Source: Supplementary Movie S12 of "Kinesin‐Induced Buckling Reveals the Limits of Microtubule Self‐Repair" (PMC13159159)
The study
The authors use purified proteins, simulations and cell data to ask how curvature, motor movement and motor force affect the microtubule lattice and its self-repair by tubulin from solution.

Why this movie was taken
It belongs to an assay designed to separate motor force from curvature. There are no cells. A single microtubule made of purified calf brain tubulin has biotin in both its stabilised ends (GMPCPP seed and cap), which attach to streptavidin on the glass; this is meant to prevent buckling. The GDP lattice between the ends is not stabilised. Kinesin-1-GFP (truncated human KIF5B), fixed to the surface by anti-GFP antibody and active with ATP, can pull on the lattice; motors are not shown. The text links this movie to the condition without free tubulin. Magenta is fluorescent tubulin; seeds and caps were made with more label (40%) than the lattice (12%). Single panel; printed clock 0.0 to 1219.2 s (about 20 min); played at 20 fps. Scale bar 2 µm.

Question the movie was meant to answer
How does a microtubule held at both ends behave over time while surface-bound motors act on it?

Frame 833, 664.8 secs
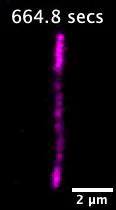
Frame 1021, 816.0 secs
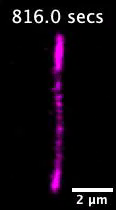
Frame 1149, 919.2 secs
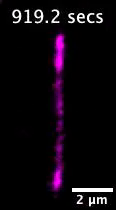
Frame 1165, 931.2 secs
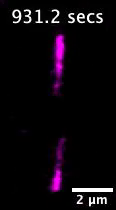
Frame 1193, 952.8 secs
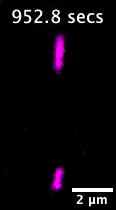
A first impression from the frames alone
The GDP lattice fades locally for about two minutes before it breaks at the same place. Frames: this stretch weakens from about 800 s, falls to about 60% of its earlier level relative to neighbouring lattice by 864 to 926 s, still carries signal at 926.4 s, and lies within the gap at 928.8 s. Other dim spots recovered. Established: without free tubulin, lost dimers cannot be replaced. Inference: protofilaments are probably lost piecemeal while the rest bridge the site, so the lattice survives losing a large share of its wall before it fails. If the signal counts tubulin, the level just before failure estimates how much wall is needed. Similar dimming before motor-associated breaks is already reported (PMC7611741). What is new here is that it happens in an end-anchored, nearly straight shaft. Motor force, spontaneous loss and photodamage all remain possible causes.

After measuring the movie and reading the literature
Microtubule wall seems to thin before it snaps
In one filmed microtubule pinned at both ends over working motors, a short stretch dimmed for about two minutes and then became part of the break, as if the tube had lost part of its wall first; similar dimming before motor-driven breaks is already in print.

What is missing comes first. This is one microtubule in one movie; raw data, a structural readout and matched controls without motors or with less light are not available, and the one test of directional spread that could be run failed to support it.

A microtubule is a hollow tube of about 13 strands. Here one was pinned at both ends over active kinesin-1, with no free tubulin to replace lost subunits. The first reader saw one stretch fade before the break.

The pixels bear that out. Relative to its own history and distant lattice, the stretch sits near 1.0 for 795 s, then averages 0.74, 0.65, 0.57 and 0.48 before the shaft parts between 926.4 and 928.8 s. Six of seven late windows fell below 0.75, against none of 41 earlier windows anywhere on the shaft. Distant lattice keeps its brightness, the pixels are not clipped, and the tube neither widens nor kinks. Noise and bleaching are poor explanations; local lifting from focus is unlikely but untested.

Some measurements complicate this. One late window rebounded to 0.79. A sudden and a gradual onset fit about equally. The dim site lies at the lower border of the first gap, not its centre. Lattice above the site dimmed more than lattice below, but one region above did not fall steadily, lattice below also dipped slightly, and a fitted front did not move significantly. One-way spread is therefore only a lead.

The best explanation is partial wall loss followed by failure of the rest. Fading is seen; protofilament loss is inferred; cause is untested. How much wall was left cannot be read off, because the paper's videos were background-subtracted and smoothed. The AMPPNP curve implicates motor activity only for the population.

The paper says only that this microtubule eventually breaks, but its figures show more. Fig. 6b at 15:36 has a dim mid-shaft. In Fig. S8, by eye, three of six microtubules carry a dim continuous stretch for minutes, two are suggestive and one looks abrupt. None of this is described or measured in the passages I read.

The phenomenon is already in print: PMC7611741 reports that most motor-associated breaks were preceded by a local loss of fluorescence, attributed to dimer loss. What remains new is a measured time course in one end-anchored, nearly straight shaft: a modest new case of a known kind.

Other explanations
Noise or focus fluctuation, about 3%. For: patchy lattice, noisy onset. Against: 0 of 41 early windows as deep; flat reference.
Weakened stretch lifting out of the confocal focus, about 9%. For: a softened site may move; confocal imaging. Against: no widening, no kink. Not directly tested.
Two overlapping microtubules, one lost first, about 4%. For: a drop of roughly half. Against: no residue after the break.
Local dye bleaching without tubulin loss, about 4%. Against: other lattice does not bleach.
Cause of the loss (separate): motor stepping or pull, spontaneous loss, photodamage and growth defects cannot be separated here.

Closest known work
Nearest: PMC7611741 (opened): 'most breaking events were preceded by a local reduction of microtubule fluorescence, which we hypothesized was due to the loss of tubulin dimers', in gliding and motility assays (Fig. 2K legend). Same event, motor-driven setting and reading. Left as new: a time course in one shaft anchored at both ends and nearly straight.
PMC7280784 (opened): laser damage dims tubulin locally, then repair or breakage, with tubulin present.
PMC13345139 (opened): kinesin-1 damage and CLASP2 repair; no pre-break intensity trace in the passages read.
PMC5576077 (opened): lattice integrity by EM and tubulin incorporation, static samples.
PMC13159159 is the source.

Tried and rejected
Equal dips earlier: 0 of 41 windows. Bleaching, focus change, saturation, clipping, widening, kinking: none explains it. Step versus ramp: not separable. Front speed: not significant, so one-way spread is not claimed as shown. Buckling movies: curvature and motion prevent a matched trace; one clip seen by eye only.

